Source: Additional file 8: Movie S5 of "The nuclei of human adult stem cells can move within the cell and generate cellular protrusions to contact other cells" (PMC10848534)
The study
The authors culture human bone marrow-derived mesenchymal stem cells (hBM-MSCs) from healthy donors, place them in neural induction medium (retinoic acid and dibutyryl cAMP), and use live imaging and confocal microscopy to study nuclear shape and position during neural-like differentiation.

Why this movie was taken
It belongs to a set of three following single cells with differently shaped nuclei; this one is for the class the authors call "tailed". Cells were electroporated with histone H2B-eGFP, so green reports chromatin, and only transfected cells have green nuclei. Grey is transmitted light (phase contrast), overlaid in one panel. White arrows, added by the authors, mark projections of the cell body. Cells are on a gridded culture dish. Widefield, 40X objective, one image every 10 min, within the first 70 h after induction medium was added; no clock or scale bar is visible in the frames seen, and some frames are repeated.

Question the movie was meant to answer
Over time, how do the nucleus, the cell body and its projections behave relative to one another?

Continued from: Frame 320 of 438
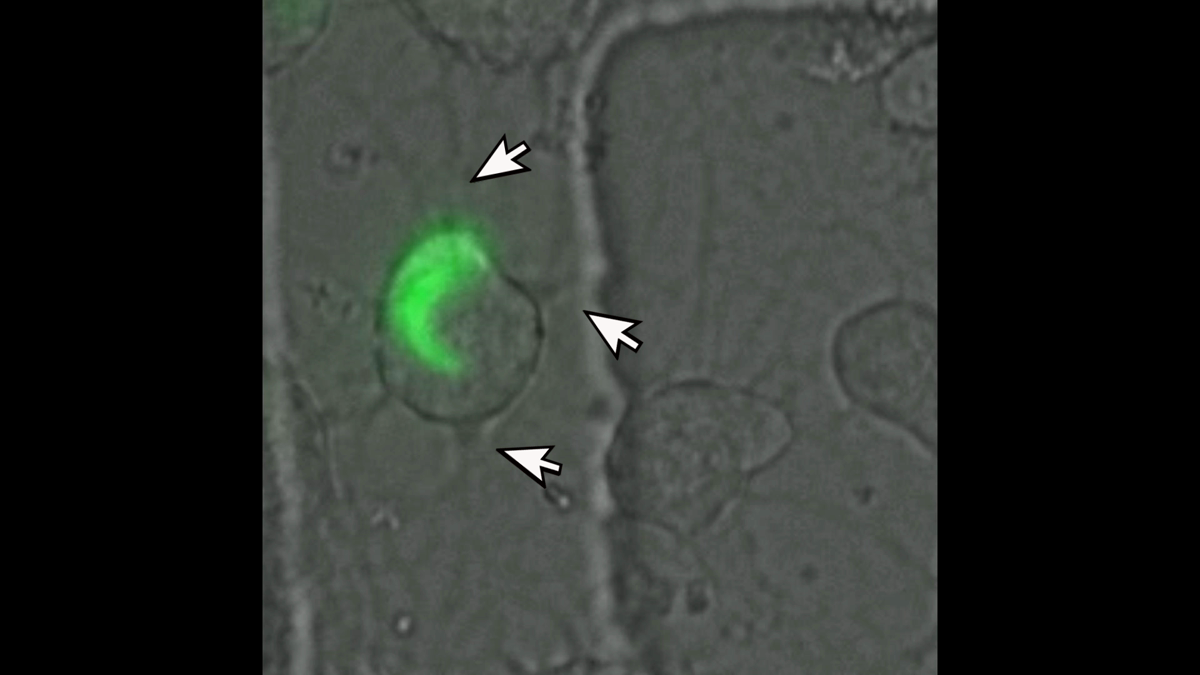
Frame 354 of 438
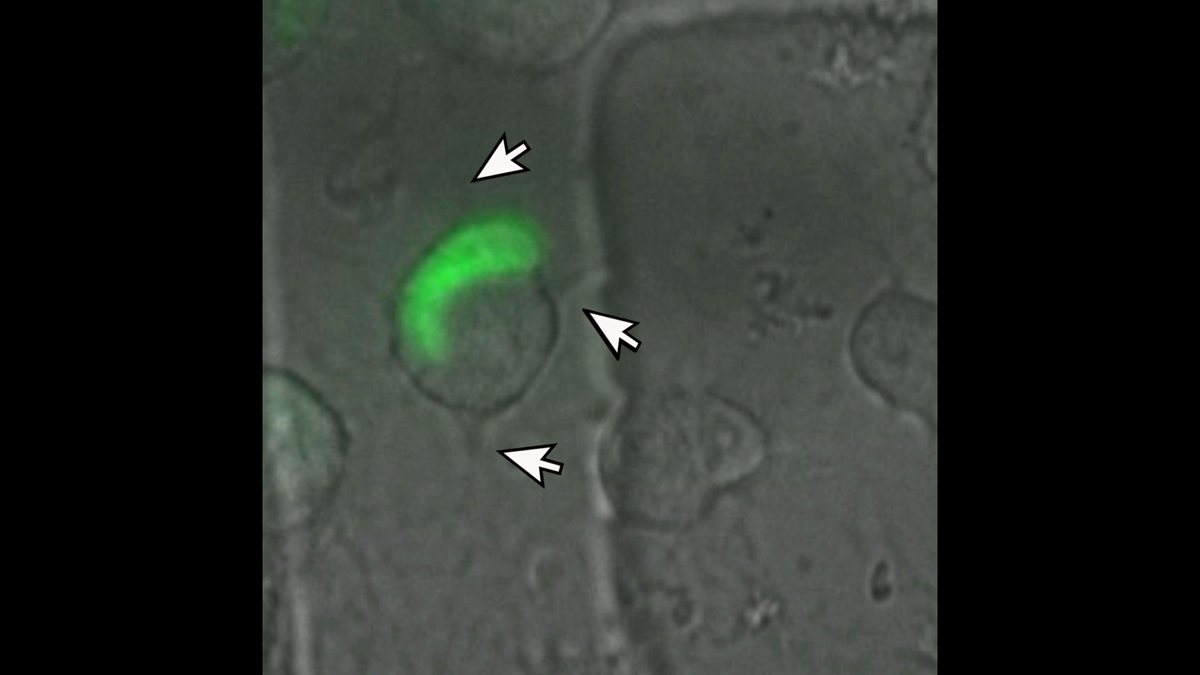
The cell keeps turning its nucleus the same way around the margin, but here head and tail move together. Over the first 20 of about 50 min, the chromatin-rich head passes the upper arrow toward the grid-line flank while the tail withdraws from the lower side, turning the long axis by about 20°. The turn then nearly stalls, with one slight reversal. In the last step the tail swings outward toward the opposite flank and the crescent opens into a broader, more even band. Early rotation of the whole crescent fits a stiff lamina and chromatin passing force along it, but it does not show where the force is applied. Tilt could alter its apparent width.

The body stays round and shifts about a tenth of its diameter toward the grid line, so part of the head's travel is carried by the cell. Its projections change separately. The lower stalk sharpens early, then thins. The flank process becomes clearer late, when the nuclear turn has already slowed, although the head now approaches its side.

The neighbour across the grid line regains a lobe holding a rounded, possibly nuclear, outline. A weakly fluorescent cell on the other side rounds up as it moves into view.

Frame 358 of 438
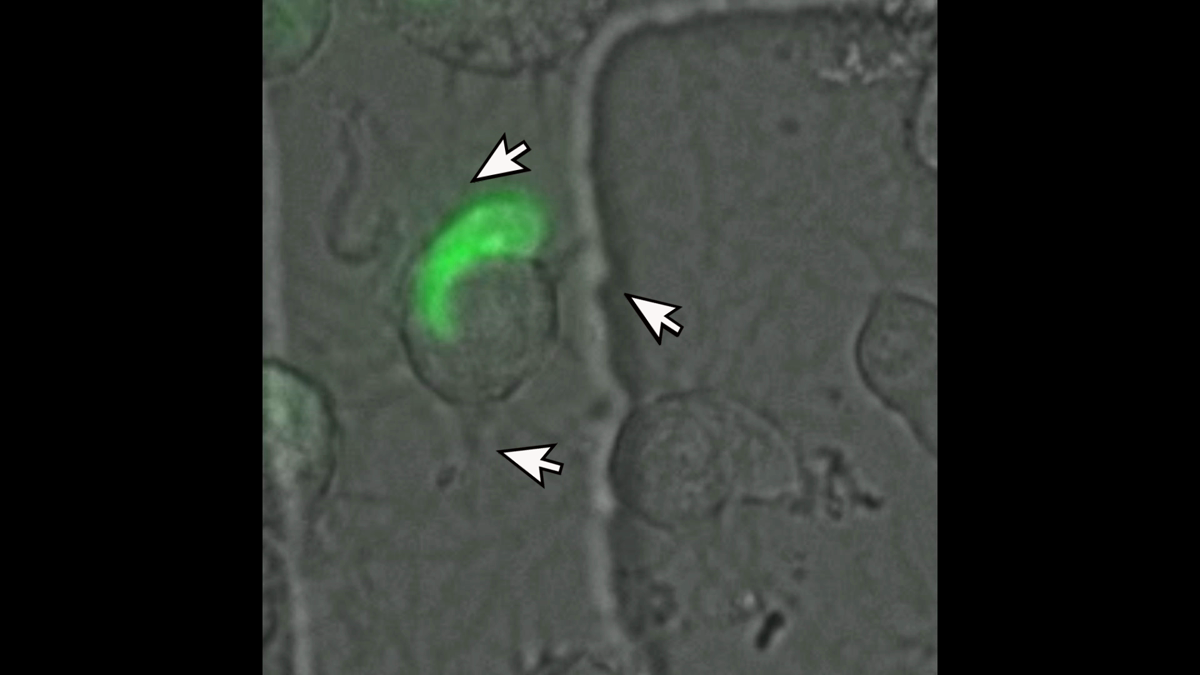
The cell pushes its chromatin-rich head outward again, renewing the bulge without carrying the turn much farther. In one 10-min step, the head rises beyond the rounded cytoplasm toward the upper arrow and broadens. The tail narrows and follows a short way, leaving a band of cytoplasm between it and the flank cortex. The head-tail contrast that had evened out is therefore back, probably because uneven cytoskeletal force or cortical squeezing shifts nuclear volume headward, though tilt could contribute. Brighter H2B-eGFP patches at the concave edge of the head coincide with a sharper view of the whole field, so focus explains them better than chromatin compaction.

The flank process again shows as a thin strand reaching the grid line, as it did before the last turn, so this is better visibility or renewed extension of a standing process rather than a new one. The head lies near its base but moves outward rather than along it, so coupling still looks loose. The lower stalk stays faint. The neighbour across the grid line rounds its main body and spreads its lobe into a thinner, pointed sheet.

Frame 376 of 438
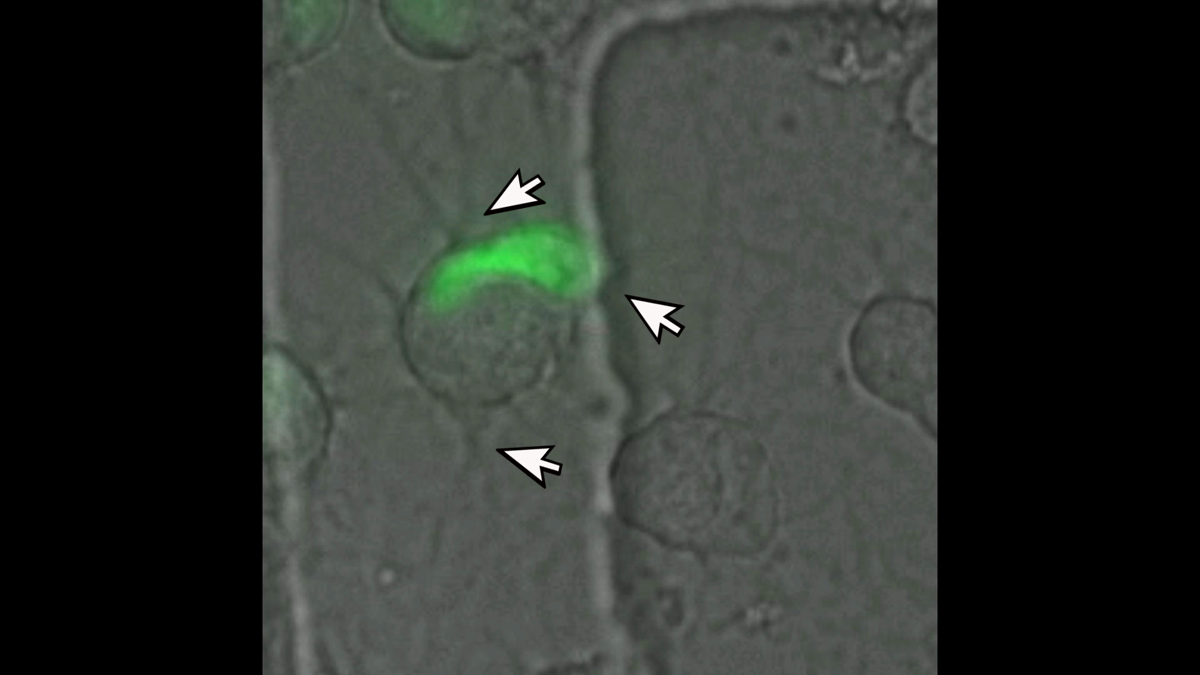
The cell carries its nucleus farther around the margin in the same direction, until the chromatin-rich head sits at the grid-line flank. Over about 30 min, the head first swings while the tail barely shifts. The tail then follows, and the crescent becomes an even arch as the bulge is drawn back into a rounder body. Finally the head pushes out again and the crescent straightens. This head-first sequence fits force applied near the head, probably by motors or cortical flow, with the stiff lamina and chromatin dragging the tail.

The head now occupies the place where the flank process emerged, and that strand is no longer distinct. Nucleus and projection therefore converge here, qualifying the last note's loose coupling, although the process may be hidden by the grid line. Elsewhere, fine strands appear near the upper arrow and along the tail-side flank, and the lower stalk persists, without drawing the nucleus. The neighbour across the grid line retracts its pointed sheet, re-extends briefly, then rounds.

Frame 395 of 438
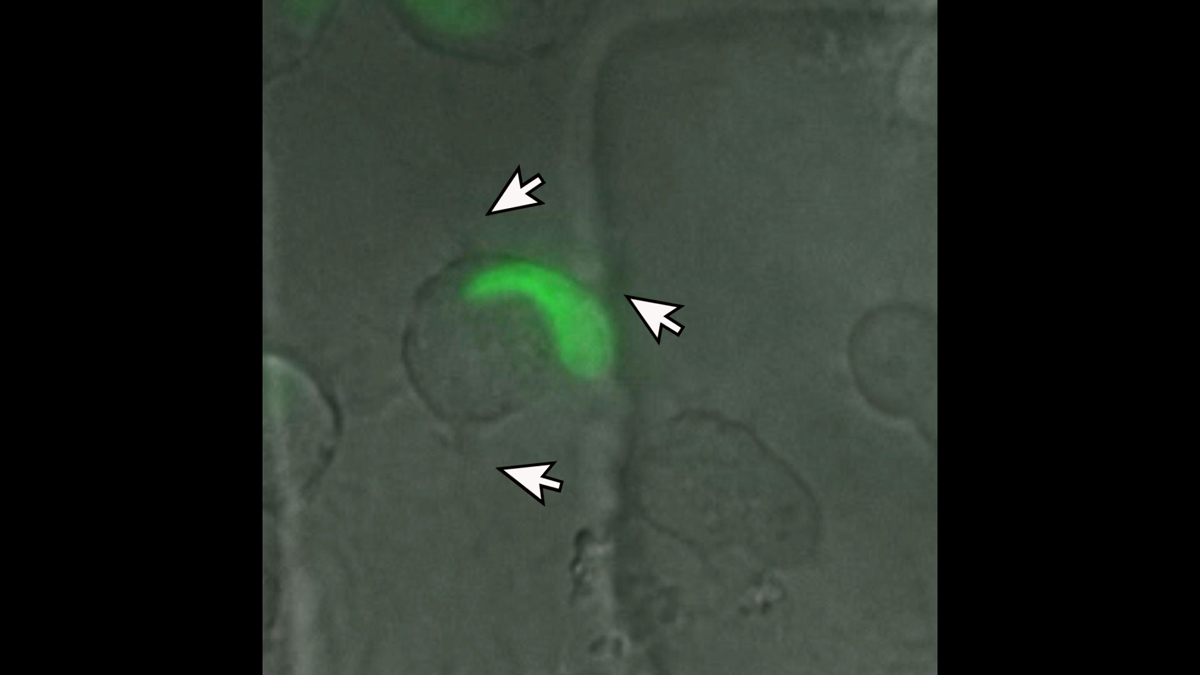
The cell carries its nucleus past the grid-line flank in the same direction, bringing the chromatin-rich head back to the side it faced early on, so its net path now completes about one circuit. Over about 30 min, the head steps down the flank first. The tail follows as the body rounds, and the head then advances again and broadens while the tail thins. The order again fits force applied mainly near the head, probably by motors or cortical flow, although focus shifts late and could exaggerate the width difference.

The head does not stop where the flank process emerged, so their convergence in the last note was probably passage rather than capture. The lower stalk fades to a short stub and the fine strands near the upper arrow become indistinct, partly through haze, while nuclear movement continues. Persistent attachment to any one visible projection therefore seems unlikely to drive the turn. The neighbour across the grid line extends its rounded lobe again.

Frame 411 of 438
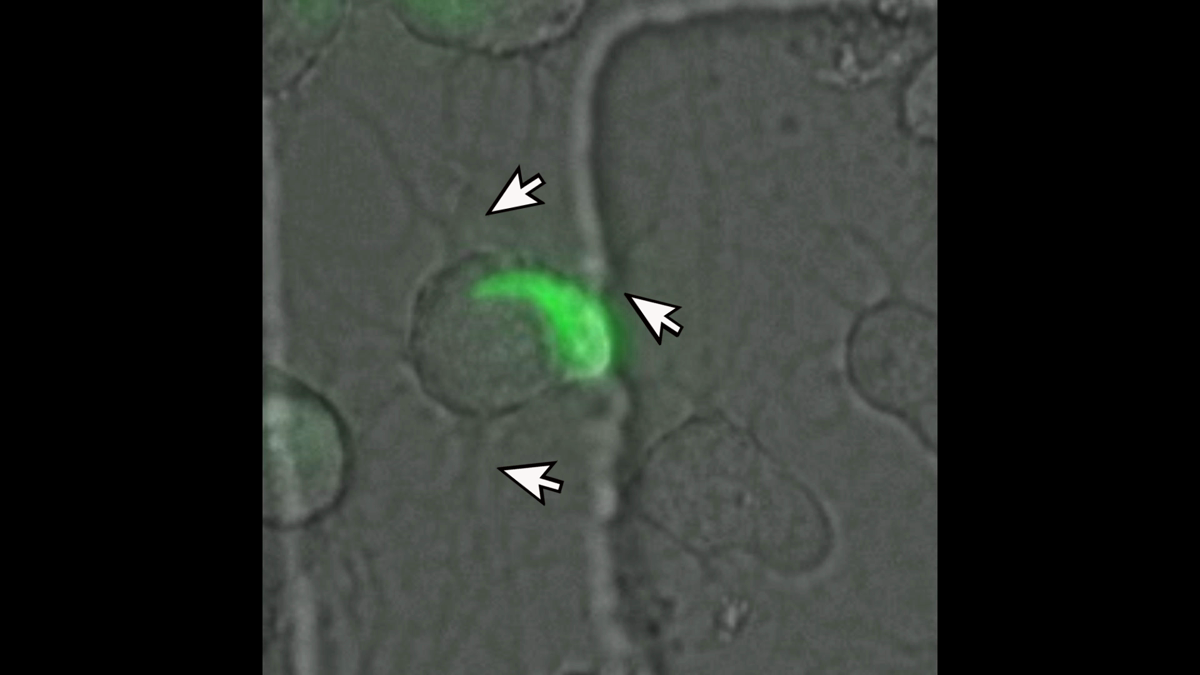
The cell pauses its nuclear turn: the chromatin-rich head stays at the grid-line flank and the tail keeps its place along the upper cortex. The pause covers only about 20 min, so a brief balance of forces is as likely as a lasting stop. The nucleus still flexes, first thickening through its middle, then drawing its tail thinner. Fluctuating cytoskeletal or cortical pressure could do this, though a focus change coincides with the first step. The brighter rim of H2B-eGFP on the head could reflect focus or the grid line rather than chromatin compaction.

Sharper focus reveals long, fine strands beyond the upper arrow, some running toward the labelled neighbours, so the strands' loss in the last note was probably optical. Those near the tail side do not visibly draw the nucleus toward them. The body stays round, its cortex becoming slightly uneven above the tail, while the neighbour across the grid line lengthens its smooth lobe.

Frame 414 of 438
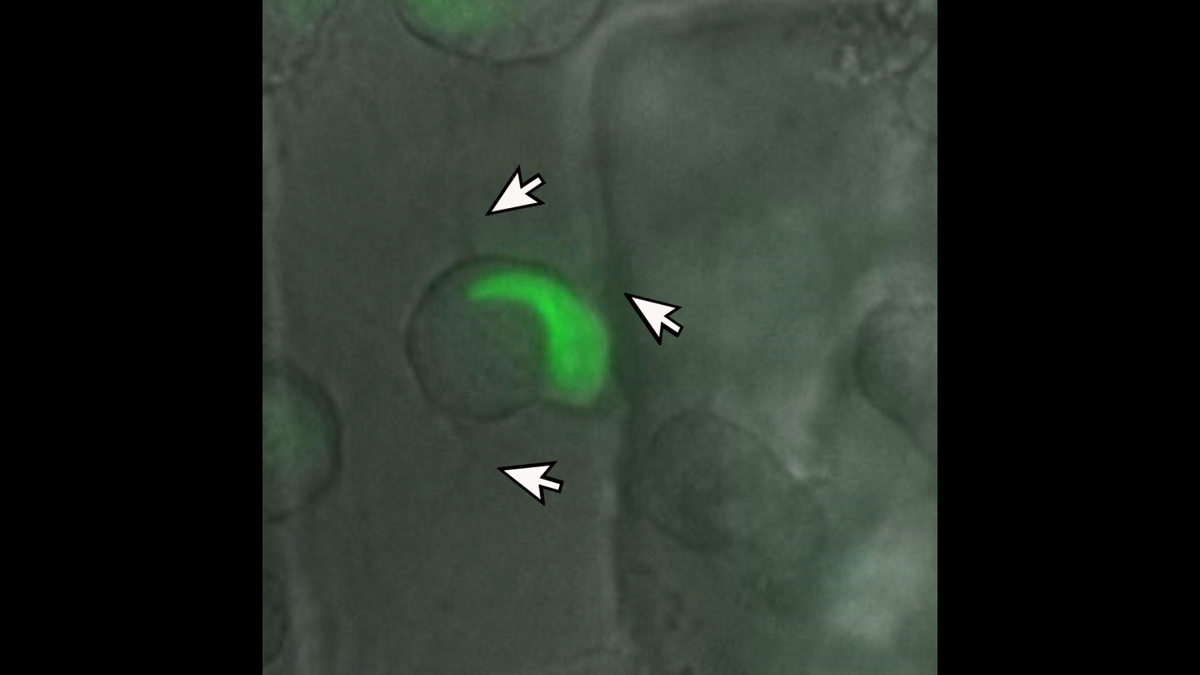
The cell ends the pause: within one 10-min step its chromatin-rich head slides about 20° farther down the grid-line flank, in the same direction as before, while the tail tip stays almost fixed along the upper cortex. The nucleus therefore lengthens into a longer arch instead of rotating as a unit. The cortex bulges around the head, with a shallow notch where the bulge meets the round cytoplasm. This looks like the first half of another head-first step, probably with motors or cortical flow acting near the head and the tail held or lagging. The bright rim on the head is gone and H2B-eGFP looks more even, favouring the optical explanation over compaction.

Out-of-focus material, possibly floating cells or debris, now veils the area across the grid line. The fine strands and lower stalk also blur, so their retraction cannot be inferred, nor can the loss of the neighbour's lobe.

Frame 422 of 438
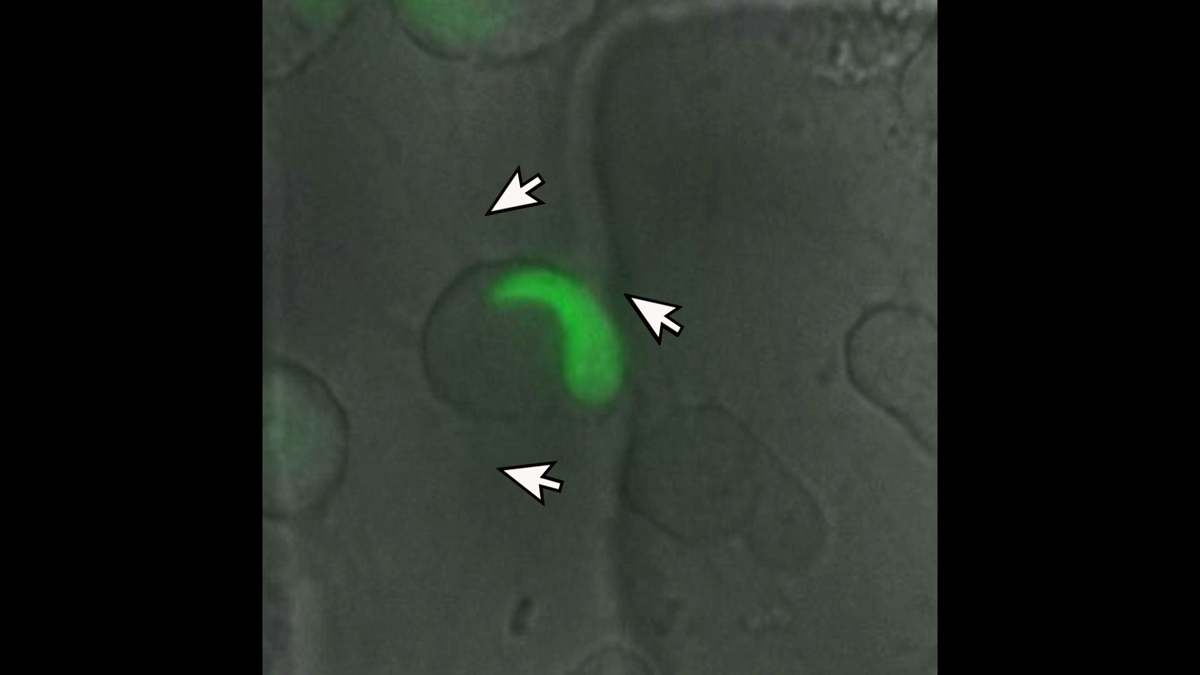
The cell shifts toward the grid line and carries its nucleus with it, so little of this movement is further turning. The change comes in one 10-min step. The cytoplasm's far edge and the tail move by similar amounts, while the chromatin-rich head advances little farther down the flank. The expected tail catch-up is therefore not clearly seen. Instead, the head narrows and the tail becomes blunter, leaving a more even arch. Relaxing pressure around the head could redistribute nuclear volume this way, though tilt or the accompanying focus change could contribute.

The lower cortex is too faint to tell whether the notch beside the head has closed, and no arrowed process is resolved. The veil across the grid line is gone, supporting floating material. The neighbour there has kept its rounded lobe, now joined by a distinct constriction, so its earlier disappearance was optical.

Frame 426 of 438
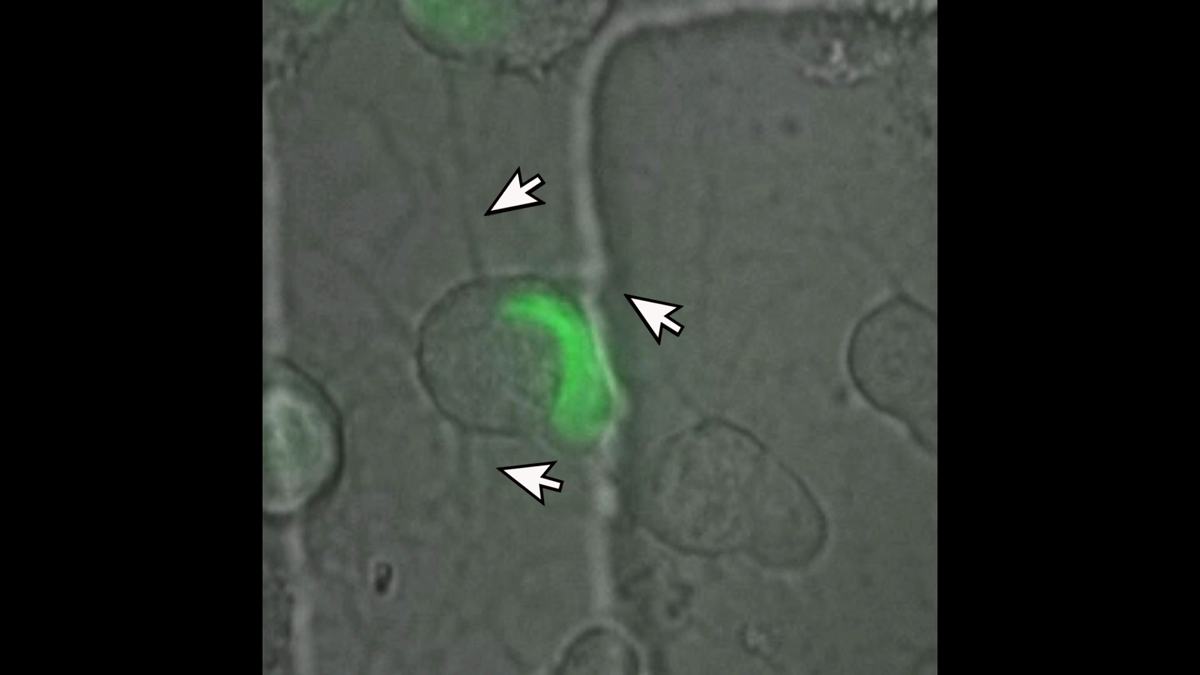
The cell resumes its nuclear turn in the same direction, this time with both ends moving. Within one 10-min step, the chromatin-rich head slides down the grid-line flank to the lower corner of the body. The tail tip draws in toward that flank. The body also shifts downward, but by only about half as far as the head, so transport of the whole cell cannot explain the turn. This is the tail catch-up missing from the last note, consistent with a stiff lamina and chromatin passing on force applied near the head, although tilt and refocusing could contribute. The head still bulges slightly beyond the body.

Sharper focus also shows granular cytoplasm filling the concave side, where it could help hold the bend. A long strand from the upper cortex runs toward the labelled neighbour above, and faint stalks remain below. These were probably only blurred before, and the head follows neither. The neighbour across the grid line shows a small corner with a fine strand.

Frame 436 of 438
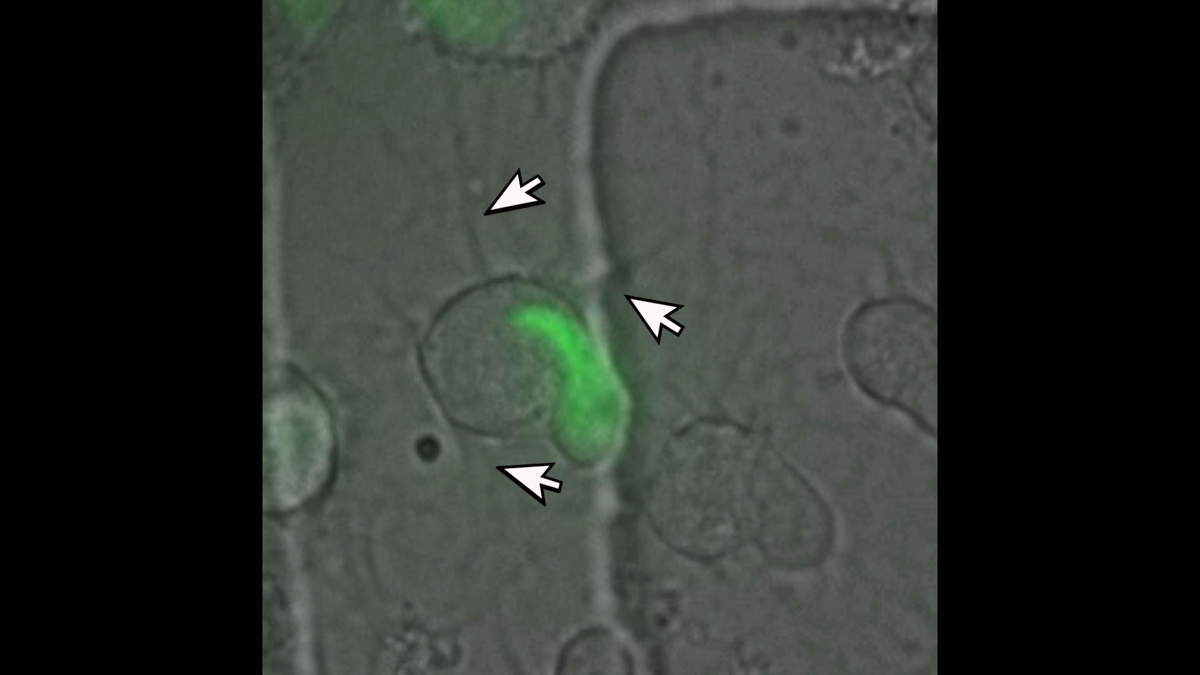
The cell pushes its chromatin-rich head outward again at the lower corner of the grid-line flank, renewing the bulge while most of the body holds still. The change comes in one 10-min step, the last in the movie. The head moves down and broadens, a notch separates it from the round cytoplasm, and the crescent straightens. The tail shifts only slightly the same way, thins, and leaves a wider band of cytoplasm beneath the upper cortex.

Head-directed pulling or cortical squeezing around the tail could drive nuclear volume headward, though tilt could contribute. H2B-eGFP looks dimmer and patchier in the swollen head than in the tail, consistent with chromatin spread through more volume, or with refocusing.

A thin process runs off the lower flank toward the lower arrow, and the upper strand persists; the head moves toward neither, so coupling still looks loose. The neighbour across the grid line deepens its constriction and shows short spikes.

